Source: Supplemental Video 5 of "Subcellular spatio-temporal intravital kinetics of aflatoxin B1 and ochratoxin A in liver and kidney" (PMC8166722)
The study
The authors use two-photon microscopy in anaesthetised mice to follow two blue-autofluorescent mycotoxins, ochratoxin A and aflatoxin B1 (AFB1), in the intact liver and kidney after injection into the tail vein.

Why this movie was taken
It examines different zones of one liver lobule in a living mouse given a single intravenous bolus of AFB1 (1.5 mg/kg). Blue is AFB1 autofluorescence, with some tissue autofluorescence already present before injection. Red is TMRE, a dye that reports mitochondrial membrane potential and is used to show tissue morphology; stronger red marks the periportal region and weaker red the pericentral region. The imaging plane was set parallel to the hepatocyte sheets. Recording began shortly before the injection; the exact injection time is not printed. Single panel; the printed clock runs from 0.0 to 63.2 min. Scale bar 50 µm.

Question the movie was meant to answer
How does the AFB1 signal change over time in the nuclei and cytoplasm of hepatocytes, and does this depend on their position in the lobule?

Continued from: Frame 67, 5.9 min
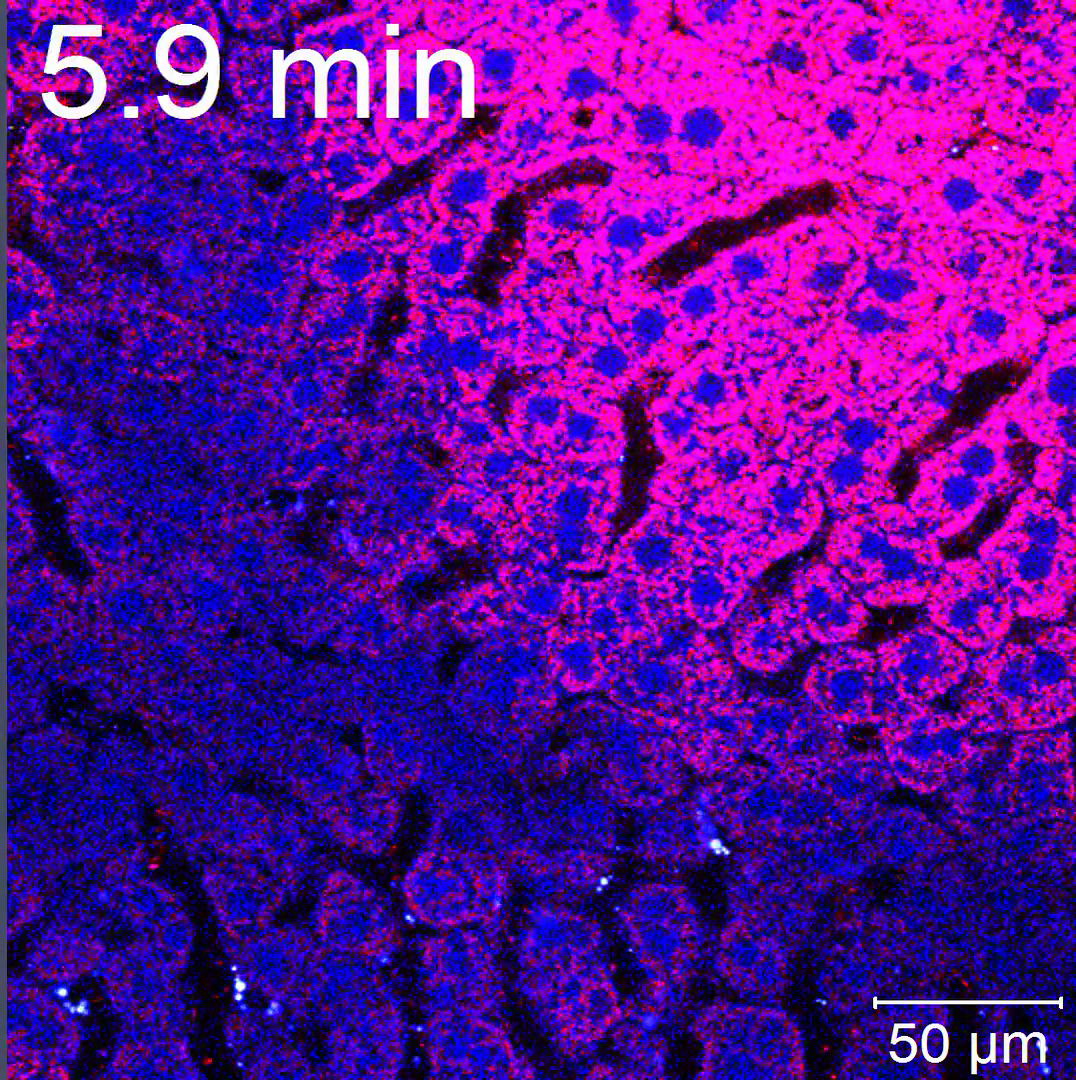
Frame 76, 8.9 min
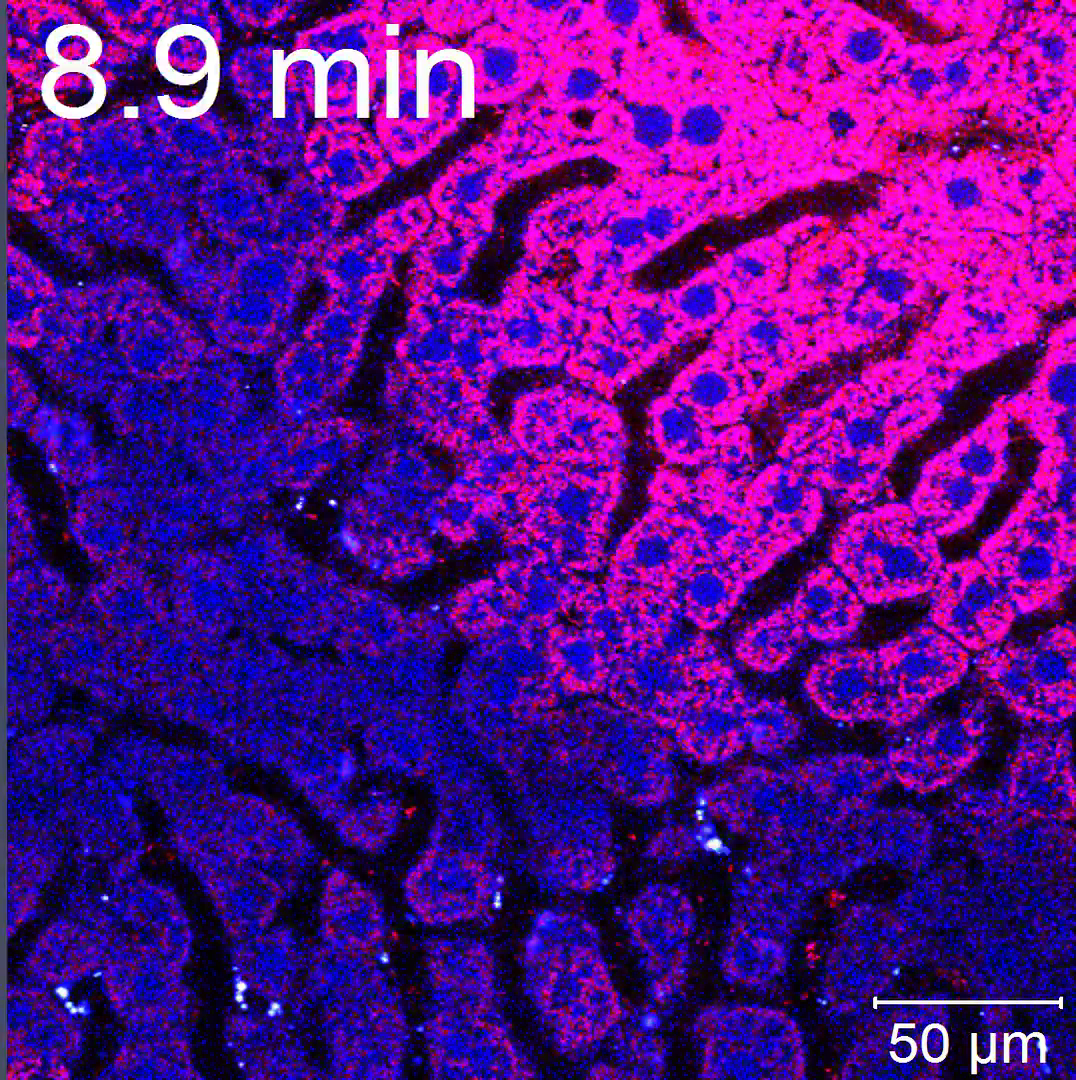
Pericentral hepatocytes reach their highest AFB1 level in this interval, at about 7 to 8 minutes, and hold it, while the upstream cells are already unloading. Periportal and mid-zone nuclei, including binucleate pairs, lose about 7 to 8% of what they had gained, nearly all of them moving the same way. Periportal cytoplasm weakens too. Pericentral nuclei and cytoplasm end the interval where they began it. The bolus is therefore probably leaving the blood, so that periportal cells, which meet toxin-poor blood first, lose more than they receive, while downstream cells are still close to balance.

Most pericentral nuclei remain about a tenth brighter than their cytoplasm, as in the mid-zone, so toxin entered nuclei well in both places. The pericentral gain in the nuclei is still about four fifths of the periportal one. Upstream extraction is enough to explain that gap; stronger local metabolism could contribute but is not needed, and saturation may hide part of the periportal peak.

Sinusoids narrow and then reappear wider together as tissue depth changes, so this is not evidence of dilation. Their lumens stay dark beside the loaded cells, and periportal mitochondria retain TMRE.

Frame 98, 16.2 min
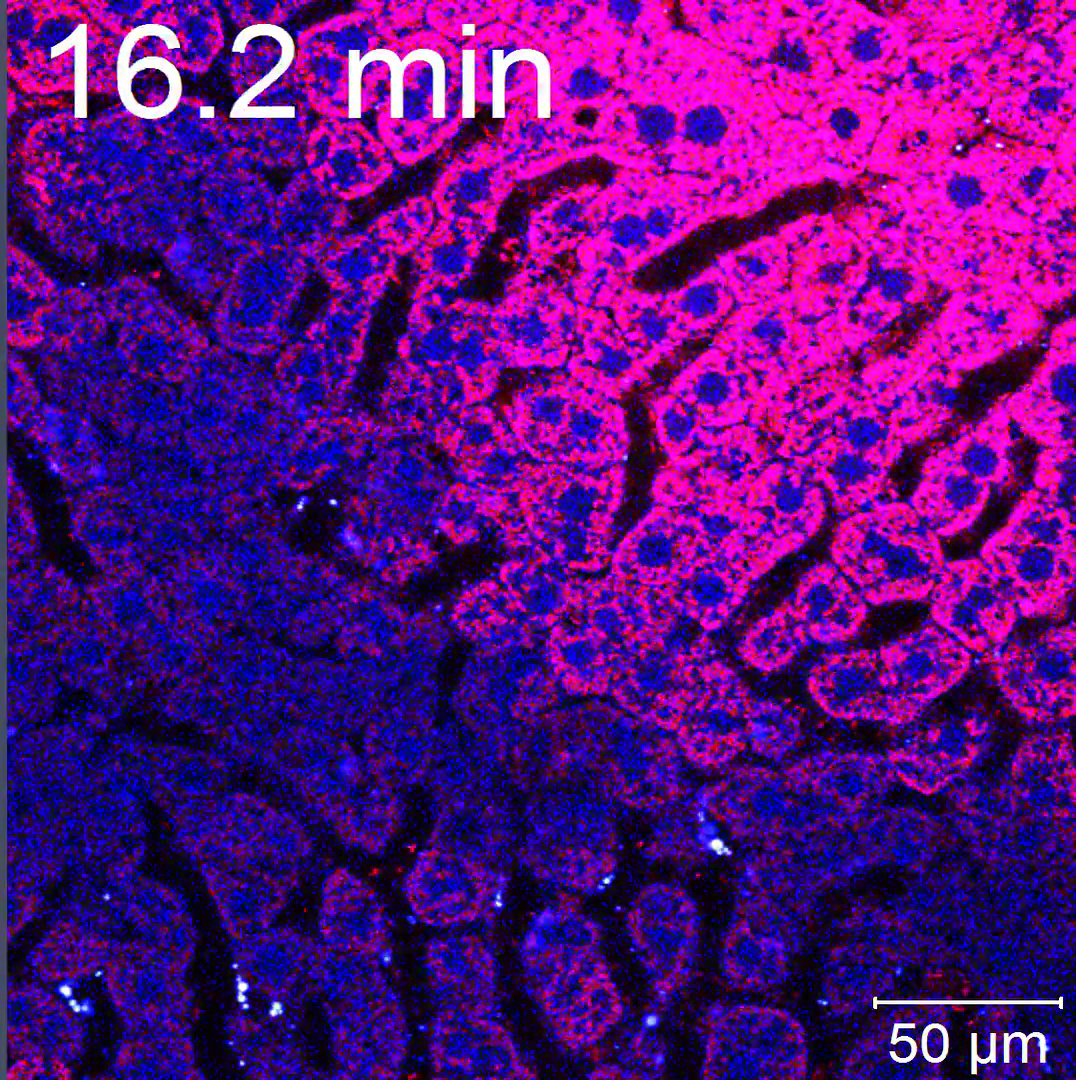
All zones are now losing AFB1 together: clearance outpaces supply in pericentral hepatocytes as well as in the periportal ones that began earlier. Over these seven minutes nuclei lose about 17 to 20% of what they had gained, whether periportal, mid-zone or pericentral, and periportal nuclei, including binucleate pairs, dim steadily rather than after a delay. This slow decline contrasts with filling within about a minute.

As blood levels fall, free toxin probably diffuses out of nuclei into a cytoplasm where metabolism and export remove it. That reversibility suggests much of the nuclear signal is not tightly DNA-bound, although conversion to less fluorescent products or bleaching could contribute. Autofluorescent deposits stay bright and periportal TMRE stays strong, which argues against a general loss of detection. Similar loss in every zone gives no sign of faster removal by the pericentral P450 system.

The narrow gaps between hepatocytes, where bile canaliculi run, do not visibly fill with AFB1 at this magnification, so this movie does not show the exit route. Periportal nuclei still hold more signal than pericentral ones, and periportal mitochondria remain polarised.

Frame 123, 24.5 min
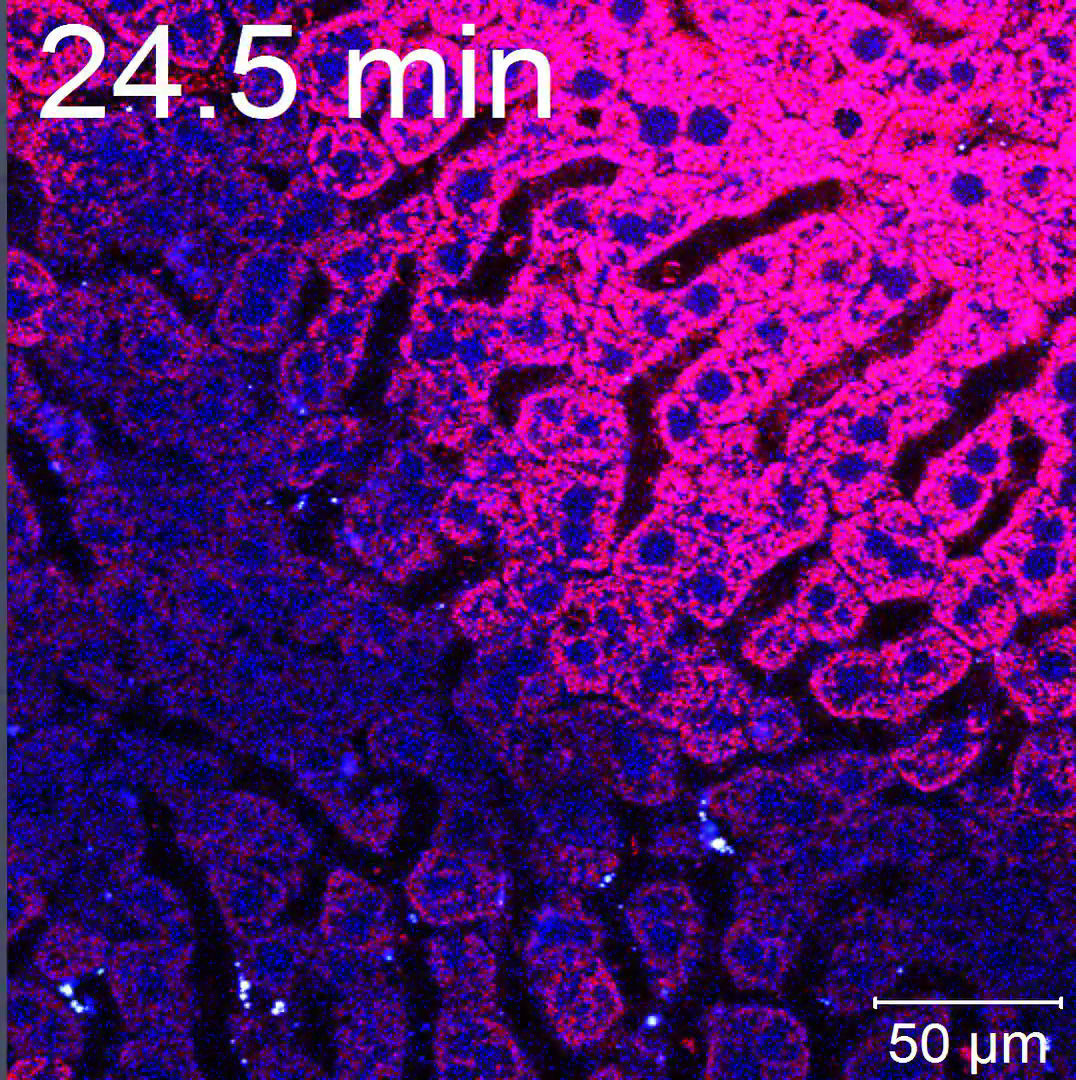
The hepatocytes keep clearing AFB1, now steadily and in both zones. Periportal nuclei that stay in the plane, including binucleate pairs, dim gradually and look darker and grainier. Their cytoplasm shifts from mixed AFB1 and TMRE signal toward TMRE alone. The pericentral haze thins too, and the weak mitochondrial TMRE there becomes easier to see. Loss from nucleus and cytoplasm together fits free exchange between them, with metabolism and export draining the cell as a whole. Nuclei are still brighter than before uptake, so clearance is incomplete; a retained DNA-bound fraction cannot be separated from remaining free toxin.

Bright deposits and periportal TMRE persist, again arguing against a general loss of detection. Neither sinusoids nor the gaps between hepatocytes gain visible AFB1, so the exit route stays unresolved, and conversion to less fluorescent products remains possible.

A small TMRE-positive ring appears inside one periportal sinusoid, perhaps a leukocyte, but this does not establish inflammation. Sinusoids opening and closing together follow tissue depth.

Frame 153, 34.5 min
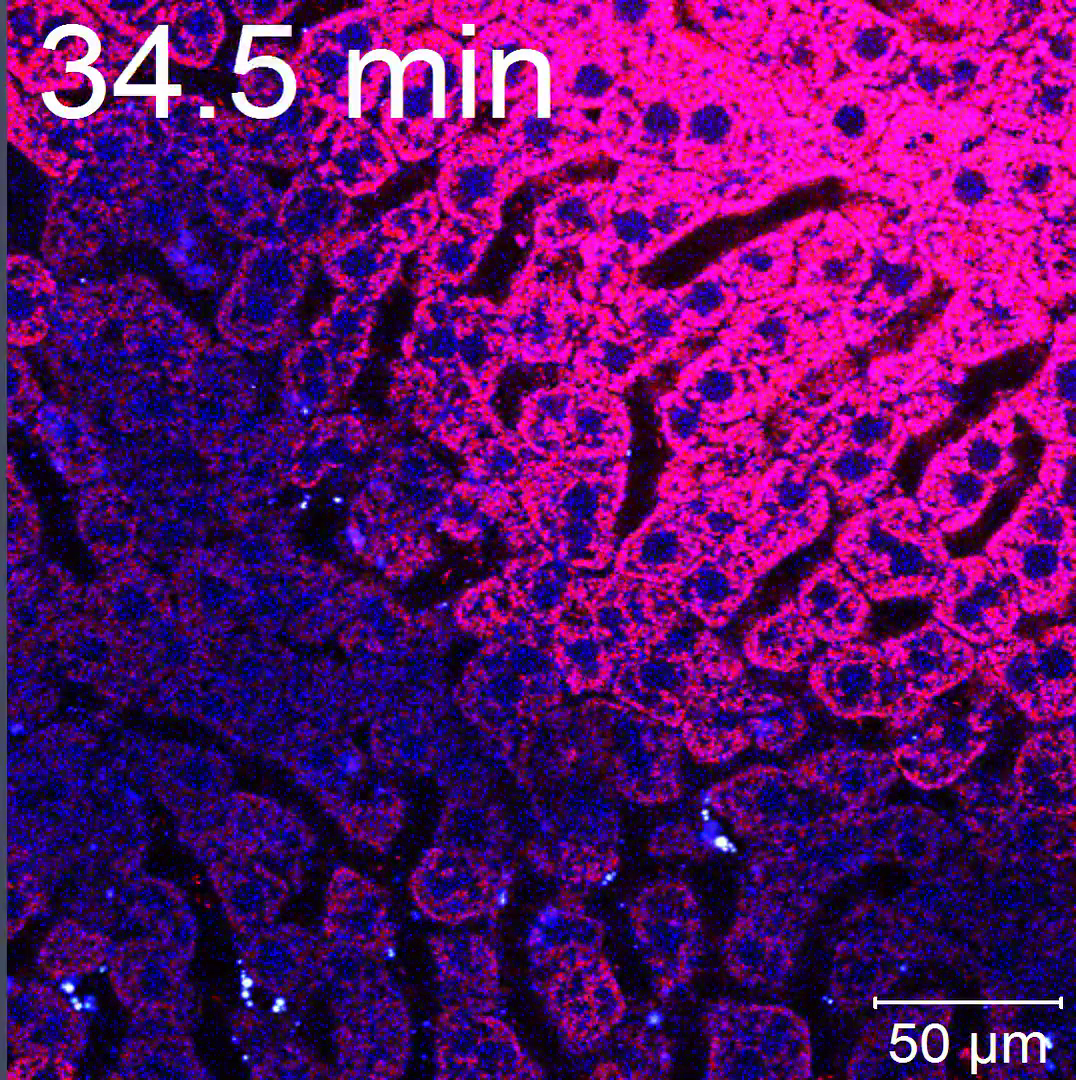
The hepatocytes are still clearing AFB1, at about the same proportional pace as before. Over these ten minutes nuclei in every zone lose a fifth to a quarter of what remained of their gain. Each step looks smaller only because less toxin is left. Periportal nuclei, including binucleate pairs, become darker and grainier, and the pericentral haze thins around a TMRE pattern that has itself strengthened slightly. A constant fraction lost per unit time, with a half-life near half an hour, fits a first-order process in which metabolism and export scale with the toxin present. From other work, mouse hepatocytes in culture metabolise AFB1 fast, removing most of a low dose from the medium within an hour (PMC10567917). What remains could include DNA- or protein-bound AFB1 or fluorescent metabolites, which this signal cannot separate.

The TMRE-positive ring in the periportal sinusoid is gone by the next image after 24.5 min, so it was probably a passing blood cell. A similar body against the wall of a neighbouring sinusoid recurs throughout, more like a resident or adherent cell. Periportal mitochondria keep strong TMRE, so half an hour after uptake there is still no visible depolarisation.

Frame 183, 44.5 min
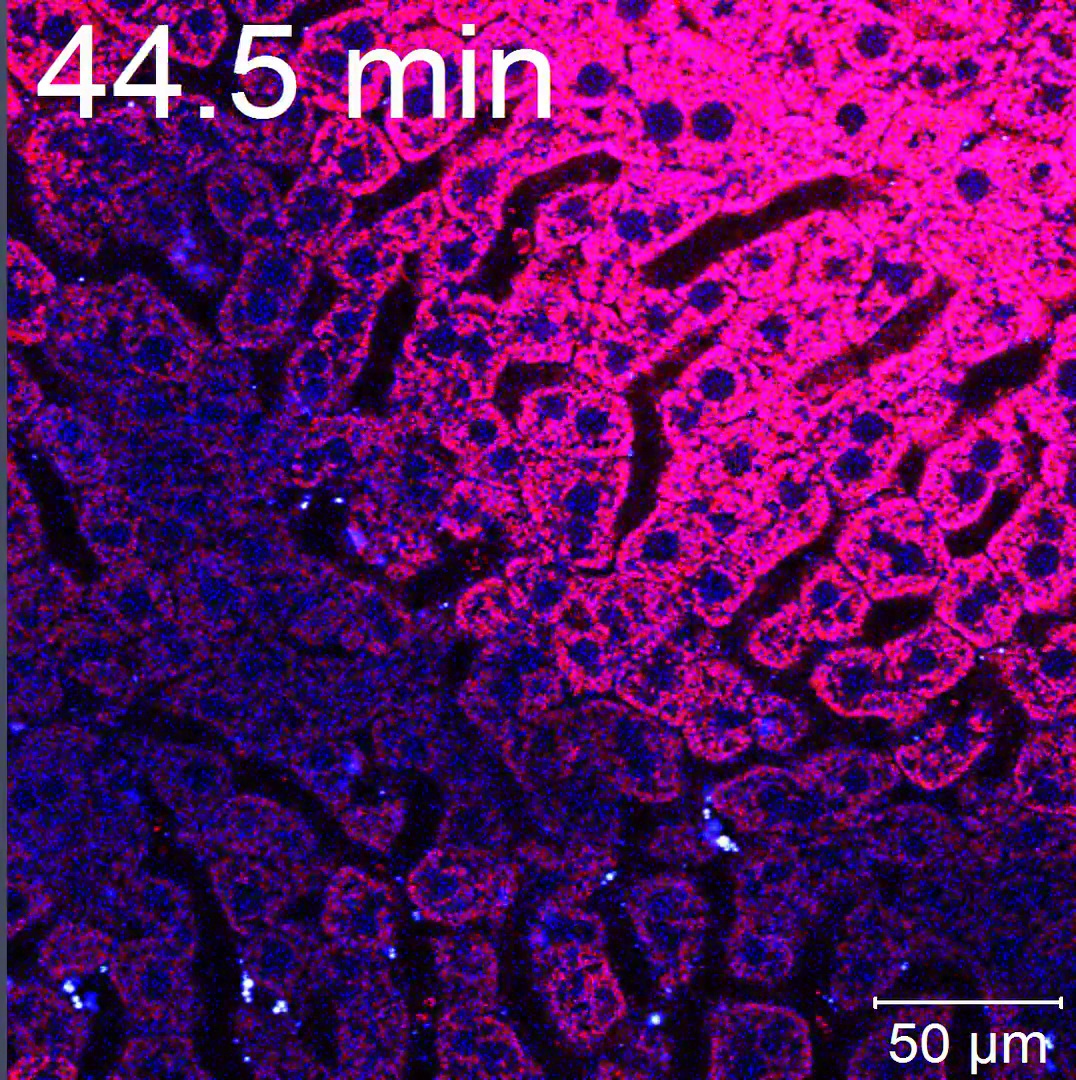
The hepatocytes go on clearing AFB1 without a change of pace. Over these ten minutes nuclei in periportal, mid-zone and pericentral cells all lose a little over a fifth of what remained of their gain, and more than nine in ten of the nuclei that can be followed get dimmer. The absolute change is small because little is left, so periportal nuclei, including binucleate pairs, look only slightly darker. Equal proportional loss in all zones still fits first-order removal, and gives no evidence yet of a separate, slowly exchanging pool. Such a pool, of AFB1 bound to protein or DNA or of fluorescent metabolites, could still lie within the remainder.

The similar pace along the lobule also suggests that pericentral P450 enrichment does not set the rate of visible loss here. Pericentrally, cell outlines and the weak mitochondrial TMRE pattern stand out better, partly because the haze thins and partly because TMRE there has risen a little.

Periportal sinusoids disappear and return with tissue depth, and neither their lumens nor the gaps between hepatocytes gain visible AFB1. Periportal TMRE stays strong and granular, so mitochondria still show no obvious loss of potential.

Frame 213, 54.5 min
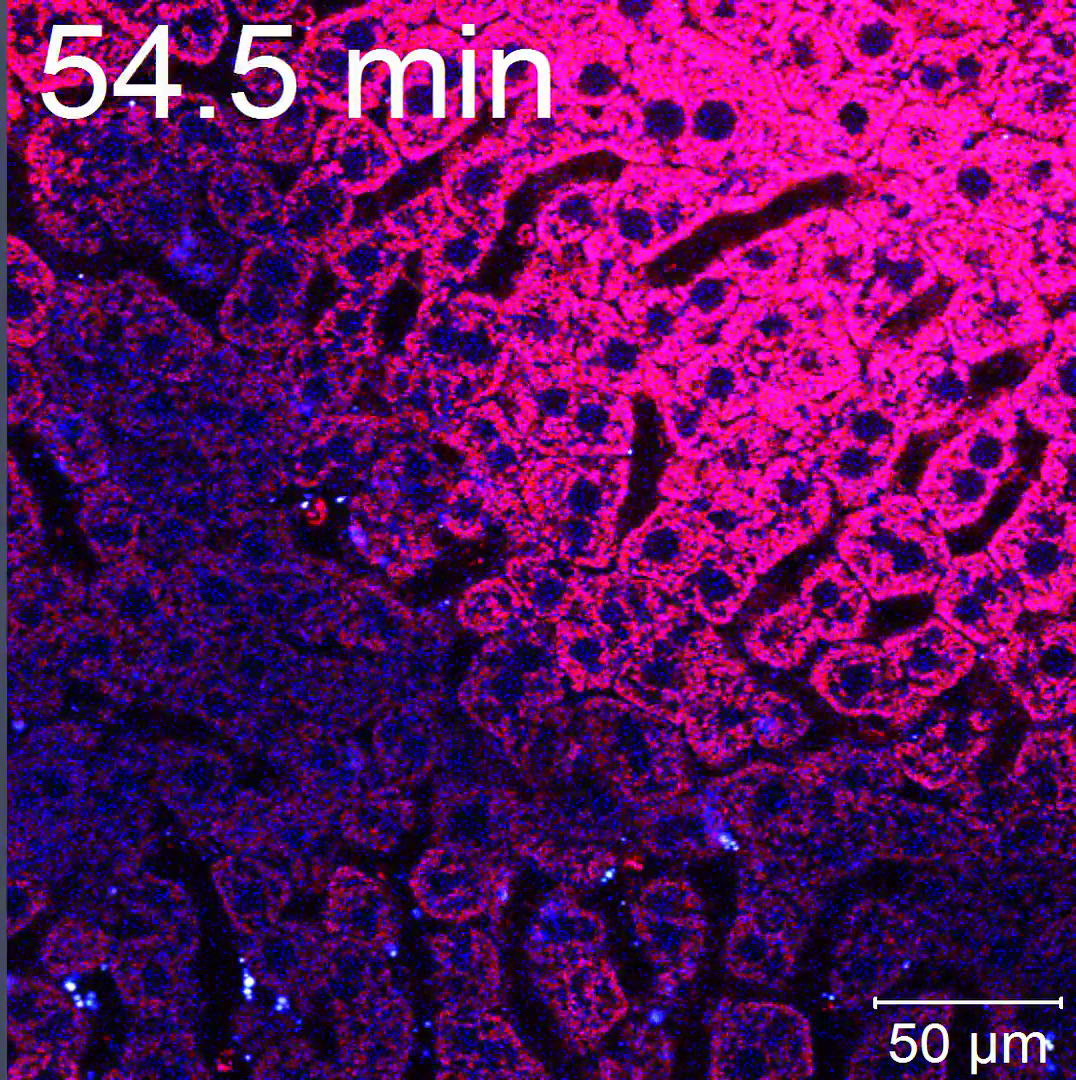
AFB1 is still leaving the hepatocytes, so the signal has not yet reached a floor. Periportal and mid-zone nuclei lose about a quarter or slightly more of their remaining gain over these ten minutes, a fall larger than the flicker between images, although each nucleus looks only slightly darker by eye. Pericentral nuclei lose less, perhaps about 15%. That difference could mean a slower or more retained pericentral fraction, such as bound toxin or metabolites, but with so little signal left it could also reflect depth shifts. All zones remain brighter than before the toxin, so this is incomplete clearance, and a dim signal does not prove that toxin or DNA adducts have gone.

A TMRE-positive body enters a sinusoid near the mid-zone edge at about 51 min, settles beside autofluorescent deposits as a ring by 51.9 min and is still there at 54.5 min. It is probably a leukocyte adhering there, though a resident cell brought into the plane is possible; one cell does not show inflammation. Periportal mitochondria keep their strong, granular TMRE, so there is still no visible depolarisation.

